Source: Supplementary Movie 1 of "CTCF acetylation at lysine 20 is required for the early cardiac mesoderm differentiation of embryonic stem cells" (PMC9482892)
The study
The authors examine acetylation of the DNA-binding, genome-organising protein CTCF at lysine 20. Using CRISPR/Cas9 they made mouse embryonic stem cells (E14Tg2A line) in which this lysine is replaced by arginine (K20R), and compare them with wild-type cells during differentiation as embryoid bodies, cell aggregates grown from hanging drops (1,000 cells per drop) in serum medium without LIF.

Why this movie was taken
It is one of a pair of movies used to compare wild-type and K20R embryoid bodies, cited with observations at day 8 of differentiation. The file carries no genotype label; from the order in the text it is probably the wild type, but this is not stated. Single panel, apparently transmitted light, with no fluorescent marker described; the large dark body is the embryoid body. The arrow is a computer mouse pointer, not part of the sample. Frame interval, duration and scale are not given.

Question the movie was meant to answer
Does the embryoid body show any spontaneous contraction, and if so, where and how regularly?

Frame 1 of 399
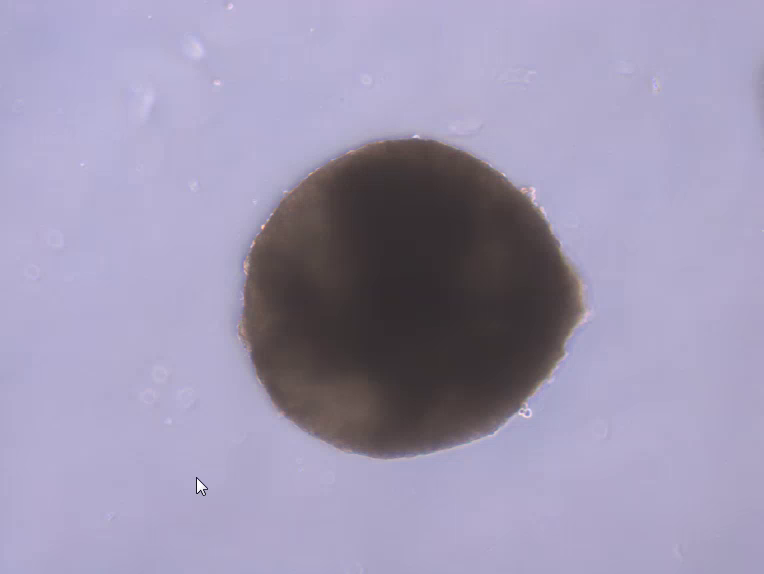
The embryoid body is a compact aggregate of thousands of cells grown from about 1,000 embryonic stem cells. Without LIF, such cells leave pluripotency and, in other embryoid bodies, form derivatives of all three germ layers. By about day 8, some mesoderm can become cardiomyocytes. Pacemaker-like cells then fire spontaneously, gap junctions pass the depolarisation on, and calcium entry with release from internal stores drives actin–myosin sarcomeres to shorten, tugging on neighbouring tissue. CTCF shapes chromatin loops that help control lineage genes, so altering lysine 20 could affect whether this programme is reached; beating is its functional readout. The genotype here is unstated.

At this moment the aggregate is cohesive, with a smooth, sharply bounded surface suggesting strong cell–cell adhesion and perhaps an outer epithelial layer. One side is drawn into a blunt peak, so growth or tension is probably uneven there. The centre is too thick to transmit much light, while paler peripheral patches may be thinner tissue or fluid-filled cavities. A few rounded cells, probably shed or dying, cling to the rim. A single frame cannot reveal beating: the peak could be relaxed, contracted or passive tissue, and only repeated, reversible displacement of the rim or interior would identify contractile muscle.

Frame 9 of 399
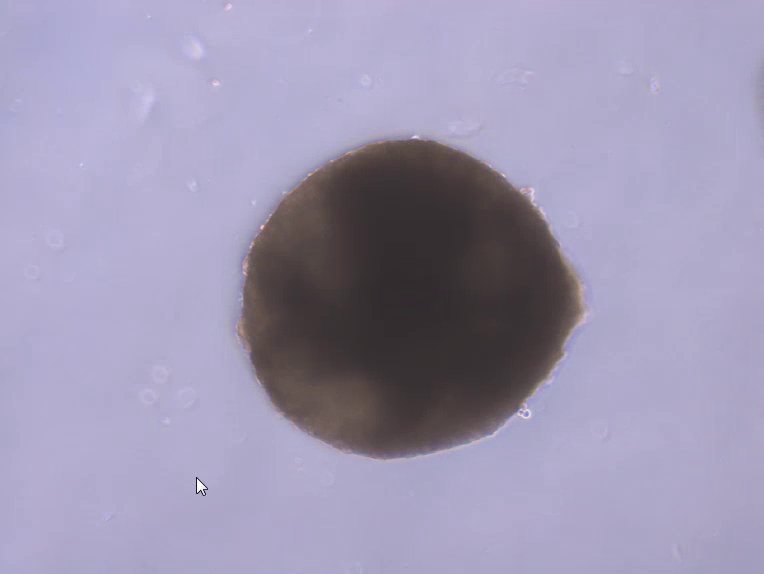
The embryoid body probably contracts once in these few frames. From about frame 4 the wall on the side away from the peak bulges slightly outward, while the shoulder beside it, next to a pale patch, is drawn flat; full deformation is reached within about two frames and most of it has gone by frame 9. At the same time the whole aggregate is rocked away from its peak by about 0.3% of its length. The local deformation is similarly small, about 1% of the radius.

Passive drift or a nudge to the dish would move the outline as a unit, so this reversible change of shape is better explained by cardiomyocytes shortening together under that wall. A fast stroke followed by a slower return suits sarcomeres pulling while calcium is high and the stretched neighbouring tissue recoiling as it is pumped away. The whole-body component alone would be weak evidence, because loose particles in the medium also move. One event cannot show a rhythm, and what lies in the opaque core is hidden.

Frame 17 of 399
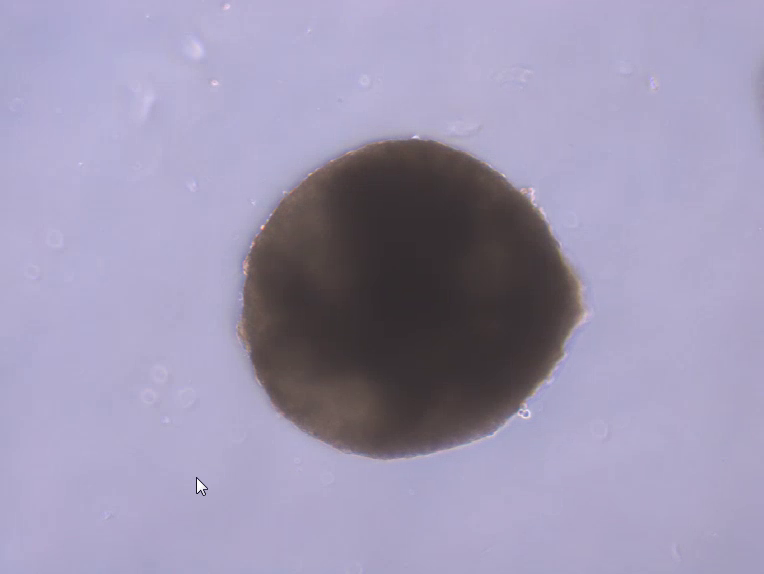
The embryoid body finishes relaxing from its first contraction. The last of the bulge in the wall away from the peak subsides and the flattened shoulder next to it rounds out again, so by frame 17 the outline is almost back to its resting shape. Recoil slower than the stroke would be expected if calcium has to be cleared and cohesive, mostly passive tissue springs back around a small contractile patch.

The peak and the paired rounded cells below it show no matching local pull. At frame 17 the whole aggregate is briefly displaced, but its shape is unchanged and loose particles in the medium shift the same way, so this is probably a small slosh of the medium rather than a second beat.

The peak therefore looks like a stable product of uneven growth or steady tension, and the contractile tissue probably lies on the opposite side. With only one contraction seen, the length of this rest cannot yet be called an interval between beats.

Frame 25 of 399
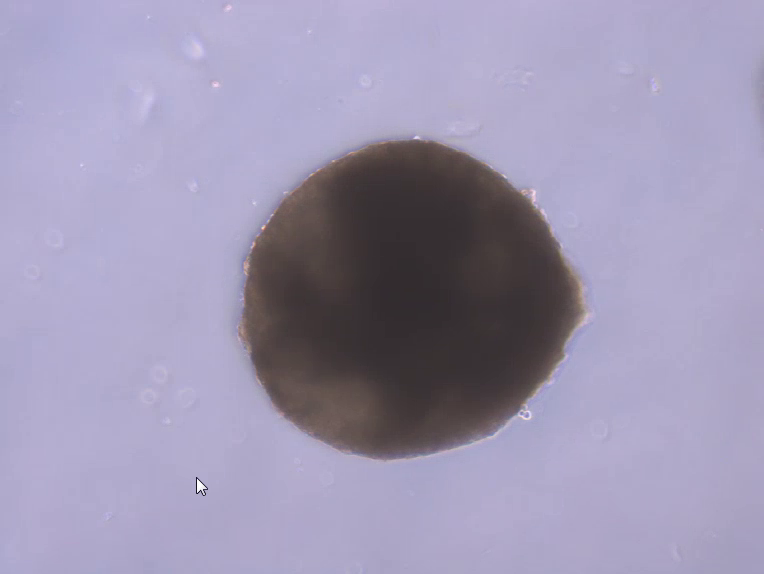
The embryoid body is at rest, with no local shortening or recoil through frame 25. The wall that bulged, the flattened shoulder beside it, the blunt peak and the paler patches all keep their resting shape. The aggregate does shift slightly as a unit, but loose particles in the medium shift by about as much in the same direction, so this is movement of the medium carrying the tissue rather than a pull generated inside it.

Cardiomyocytes in the contractile patch are probably between action potentials, with calcium low and sarcomeres relaxed, although nothing here reports calcium directly. The persistent peak further favours a standing shape set by growth or steady tension. How long the pause lasts, and whether another contraction follows, will decide whether the first one belonged to a rhythm.

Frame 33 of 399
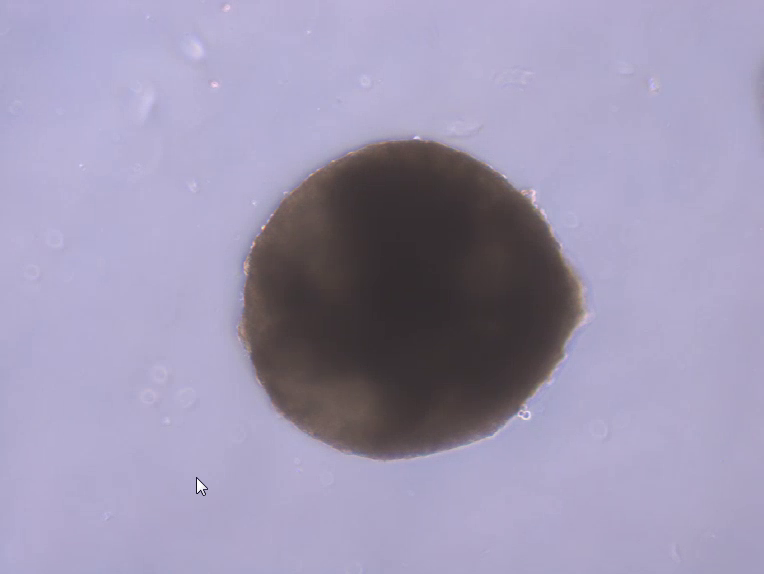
The embryoid body stays at rest through frame 33. The wall away from the peak, where the one contraction so far deformed the outline, is smooth and still, and the flank around the peak keeps its small bumps and attached cells at the same spacing. The remaining slight shift is again shared by loose particles in the medium.

A rest several times longer than the stroke fits cardiac tissue paced slowly relative to its twitch. In other pacemaker-like cells this is when the membrane slowly depolarises toward its next threshold, which brightfield cannot show. Continuous or very rapid beating is excluded at the visible edge, but a single contraction followed by silence would still look the same as a slow pacemaker. Adhesion and steady tension probably hold the outline, and nothing here yet bears on CTCF genotype.

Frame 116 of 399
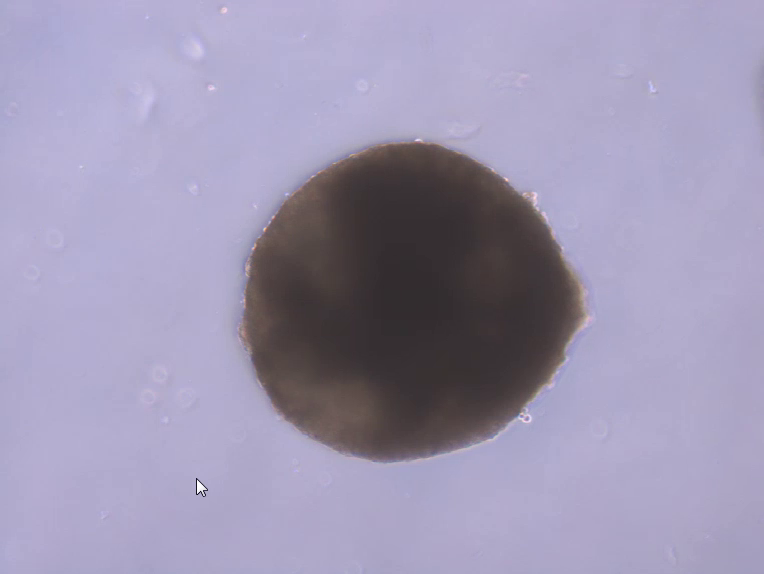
The embryoid body is beating. Three more contractions begin at about frames 35, 69 and 97, each with the same form as the first: the wall away from the peak bulges slightly, the shoulder beside it is pulled flat, and the aggregate rocks away from its peak by about 0.3% of its length. The stroke takes one to three frames, most of the deformation is gone within about five, and the tissue then rests for some 25 frames.

The same stretch of wall taking part each time points to one small group of coupled cardiomyocytes, probably with its own pacemaker cells, pulling on otherwise passive tissue. The starts are 28 to 34 frames apart, so the rhythm is fairly regular with some variation. Beneath the beats the whole aggregate slides slowly without a lasting change in its outline, probably settling or being carried. By frame 116 it is relaxed again. Control mouse stem-cell-derived cardiomyocytes elsewhere averaged about 43 beats per minute (PMC4575154), but without a frame interval this rhythm has no rate.

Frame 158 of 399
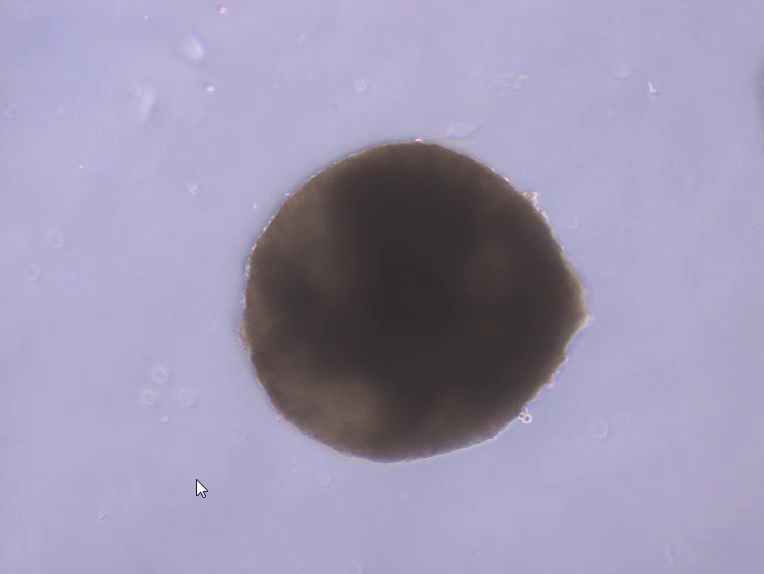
The embryoid body contracts once more in this interval, starting at about frame 130, 33 frames after the previous beat. The wall away from the peak bulges, the adjoining shoulder flattens and the peak side is drawn toward it; by about frame 137 the outline has recovered, and it is still resting at frame 158. The strong whole-body displacement that accompanies the beat is probably a reaction: a small patch pulling on stiff, cohesive tissue can rock an aggregate that is only loosely held by the dish.

A rest of about 25 frames with no smaller twitches suggests that the patch fires as one unit, as cardiomyocytes coupled by gap junctions do, rather than as independently contracting cells. The faint changes in the pale patch nearest the peak are not tied to any local pull on the rim there, so they do not mark a second contractile site. A visible beat alone does not reveal the genotype.

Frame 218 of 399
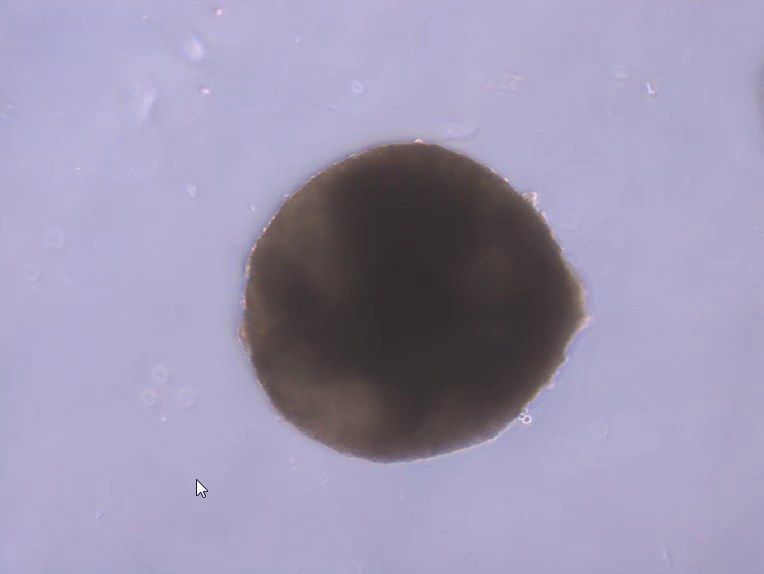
The embryoid body keeps its rhythm, with contractions starting at about frames 163 and 197. Both deform the same stretch of wall away from the peak. The first is the weakest so far, with about three-quarters of the usual local deformation, while the second is back to full strength. The interval nevertheless stays at 33 to 34 frames, so the pacemaking seems steadier than the visible force. Fewer cells recruited, or a slight change in how the aggregate rests on the dish, could each make one beat look smaller.

Loose particles in the medium continue to drift past in a common direction. Those lying close to the contracting side are carried along with a beat while distant ones move much less, which fits the tissue pushing the fluid rather than the fluid pushing the tissue. The peak, the notched flank and the paired cells move with the body without being crowded together. At frame 218 the tissue is relaxed between beats.

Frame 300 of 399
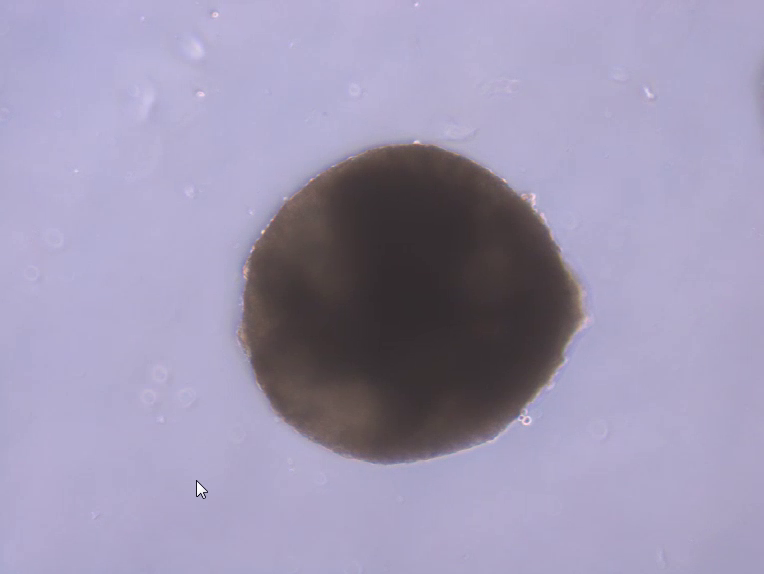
The embryoid body goes on beating and is in a contraction at frame 300. Beats start at about frames 230, 264 and 297, 33 to 34 frames apart. In the last of them the wall away from the peak bulges and the shoulder beside it flattens at 297, the aggregate then rocks away from its peak, and at 300 the deformation is beginning to ease. The change of shape leads or accompanies the rocking, as expected if local shortening drives the movement of the whole body.

The pull runs partly along the surface: the shoulder is drawn toward the bulging stretch, while the far side is simply carried. This places the contractile group at or just beneath the wall away from the peak, near a pale patch, although its depth cannot be read from a projected outline. Tissue between beats returns to the same shape, so repeated contraction is not remodelling the aggregate over this time. If this is the wild type, as the text order suggests, its cells reached working cardiac muscle.

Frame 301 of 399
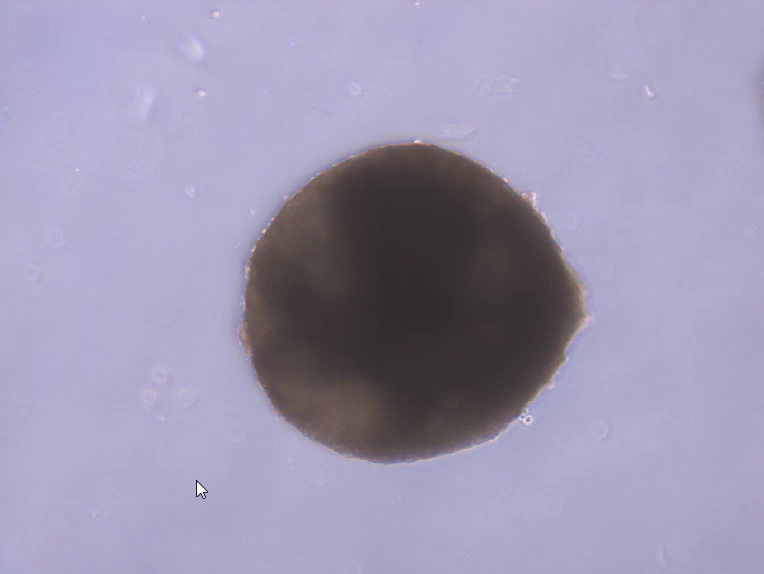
The embryoid body relaxes between these two consecutive frames. The shoulder that had been pulled flat rounds out and the neighbouring bulge subsides, losing about three-quarters of the remaining local deformation, while the aggregate swings back toward its peak by about 0.3% of its length. This is the elastic recoil of a beat already under way at frame 300: as calcium is cleared and cross-bridges let go, the stretched passive tissue restores the outline.

Many loose particles also step the same way. Those could be moved by fluid that the body displaces or by a small slosh of the medium, and the video refreshes its whole image at this frame, which may exaggerate small steps. A uniform shift would not change the curve of one stretch of wall, however, so muscle relaxation remains the main event. The peak and the paired cells are mostly carried along.

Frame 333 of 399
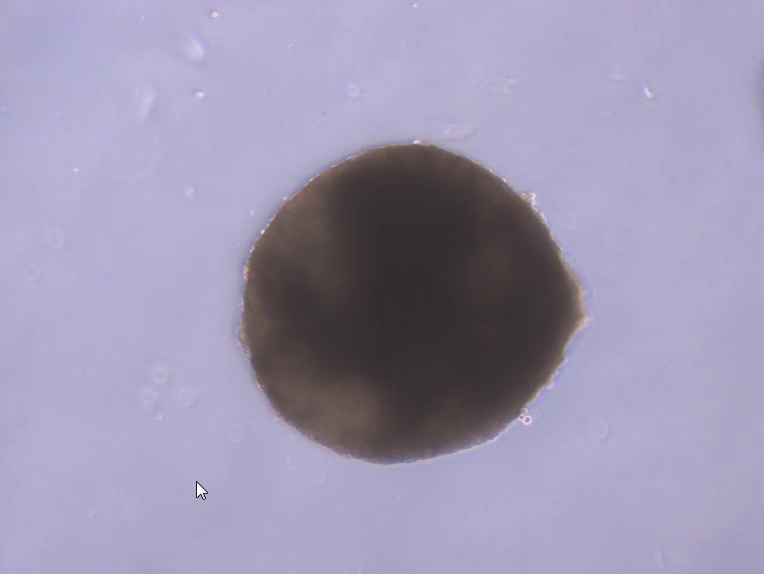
The embryoid body rests until about frame 330 and then contracts again, and by frame 333 it is close to full displacement. The wall away from the peak bulges and its neighbouring shoulder flattens from frame 331, 34 frames after the previous start, and the peak and paired surface cells are then carried toward that contracting side. The flank bumps between them are not crowded together, because the shortening is on the opposite wall.

Loose particles far from the aggregate also end shifted, but much of that is slow drift over the interval; during the beats themselves the particles nearest the contracting side move most. That pattern fits cardiomyocyte force transmitted through the tissue to the fluid. The steady interval and identical form of the stroke suggest the same pacemaker site and coupled patch are still driving it. The genotype remains unstated.

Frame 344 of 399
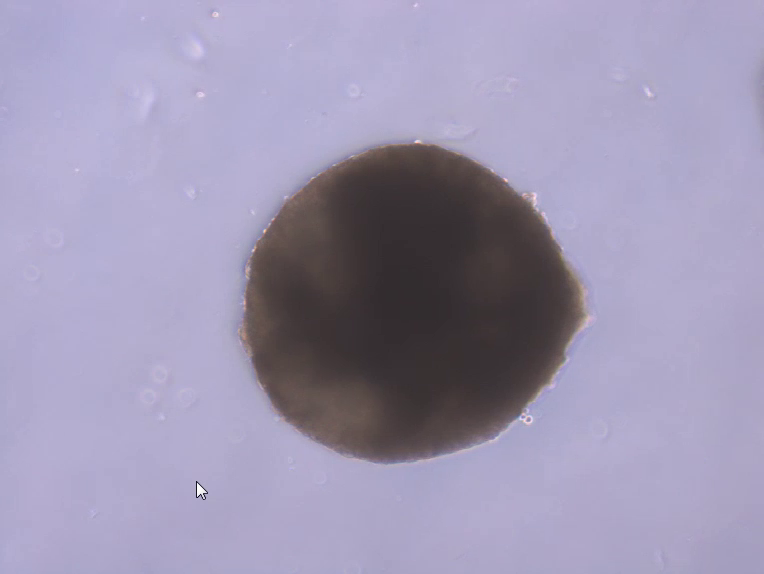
The embryoid body has relaxed from the beat seen at frame 333 and moved back toward its peak side. The flattened shoulder recovers its curve and the adjoining bulge goes down by about frame 338, and the body swings back with it, so this return is elastic recoil after contraction. The peak, flank and paired cells travel as one piece because they are passive tissue attached to a contracting wall on the other side.

Some loose particles also step back, the nearest by the most, as fluid displaced by the aggregate would. Sway of the dish alone would shift the outline without first deforming and then restoring one part of it. Adhesion between cells lets the small patch move the whole aggregate, and the slower return than stroke is consistent with cardiac relaxation, although calcium itself is not seen.

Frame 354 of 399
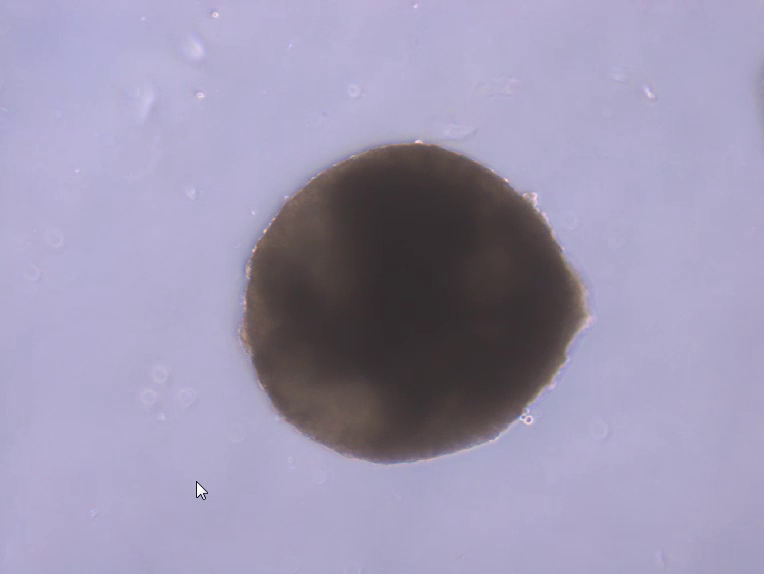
The embryoid body is in the rest phase between beats. From frame 344 to 354 the wall away from the peak keeps its relaxed curve, and the peak, the flank bumps and the paired surface cells hold their spacing. The body does jiggle slightly and quickly, but loose particles on several sides of it jiggle in step and no part of the outline changes shape, so this is probably a disturbance of the medium and not a series of small contractions.

The contrast separates the two kinds of movement: sloshing moves tissue and particles together, whereas a beat bends one stretch of wall and moves distant particles little. Resting here fits the rhythm so far, in which about 25 quiet frames follow each stroke while cardiomyocytes keep calcium low and pacemaker cells recover. Only the visible edge can be judged, and the quiet says nothing about genotype.

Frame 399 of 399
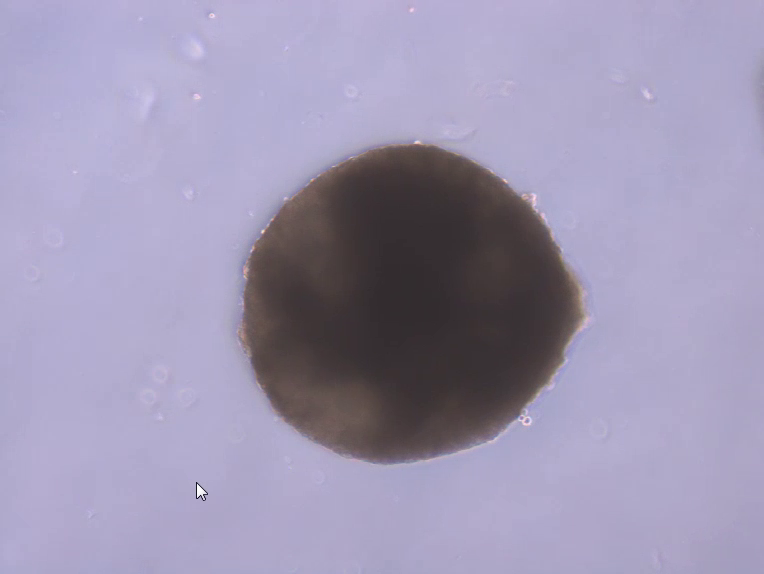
The embryoid body beats twice more and the movie ends with it contracted. One contraction starts at about frame 364 and relaxes by about 371; the next starts at 397 and is near its full extent at 399. That brings the count to 13 beats in 399 frames, spaced 28 to 34 frames apart with a mean of about 33, a regular rhythm that kept the same form and place from start to end.

In each, the wall away from the peak bulges and the shoulder beside it is drawn flat, so a small coupled group of cardiomyocytes near that wall is the probable source. The peak moves far because it is carried, not because it shortens. Between these two beats the body is also jostled, for instance around frame 376, but the loose particles move with it and its shape does not change, which marks sloshing of the medium. A brief stroke and a long rest suit sarcomeres firing together and relaxing as calcium is cleared. Rate in beats per minute and genotype remain unknown.

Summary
Embryonic stem cells in an embryoid body adhere, leave pluripotency without LIF and, in other work, can form beating cardiomyocytes over about eight days (PMC10418709). Pacemaker-like cells trigger calcium release, coupled neighbours shorten together, and the tissue recoils as calcium is cleared. Here the aggregate stayed cohesive, with its peak and pale patches preserved, and it beat throughout.

Thirteen weak contractions began at about frames 4, 35, 69, 97, 130, 163, 197, 230, 264, 297, 331, 364 and 397. In each, the wall away from the peak bulged slightly, the shoulder beside it was drawn flat, and the whole body rocked away from its peak by about 0.3% of its length. The stroke took one to three frames, most relaxation was over within about seven, and some 25 frames of rest followed. Under the beats the body slid slowly, mostly in the first 130 frames, and was sometimes jostled together with loose particles in the medium.

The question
The embryoid body does contract spontaneously. The site is the wall opposite the peak, beside a pale patch; the peak itself is mainly carried. The rhythm is regular, with starts 28 to 34 frames apart and a mean of about 33. If the file plays at 30 frames per second in real time, which is not stated, that would be about 55 beats per minute, near the 43 reported for control mouse stem-cell-derived cardiomyocytes (PMC4575154).

Stage movement cannot explain a repeated local change of shape, and most beats do not coincide with the video's image refreshes. The kymograph line crosses the rim away from the site, so it shows mainly the early slide. In the paired movie the one aggregate whose outline is fully in view showed no comparable local deformation or rhythm. That fits a difference between the two samples, but neither file carries a genotype, and so few aggregates cannot establish an effect of K20R.

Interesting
A small patch moves the whole aggregate almost rigidly: local deformation is only about 1% of the radius. A coupled group pulling on stiff passive tissue could do this. I am confident of the beat and its side, less so of its depth, since only the outline is seen. Calcium imaging, with contraction blocked by blebbistatin, would locate the group and show whether the movement needs myosin.

Beat timing varied little while one contraction, near frame 165, was about a quarter weaker. Pacemaking may be steadier than recruitment or mechanical output, though contact with the dish could also have changed. Confidence is low from one event; recording voltage and movement together would test it.

The aggregate has one lasting peak that does not drive the beat. Regional growth or steady tension could shape it. I am sure it persists, but not of its cause. Staining sections for troponin T, E-cadherin and germ-layer markers would show whether cardiac tissue lies in the opposite wall and what the peak is made of.

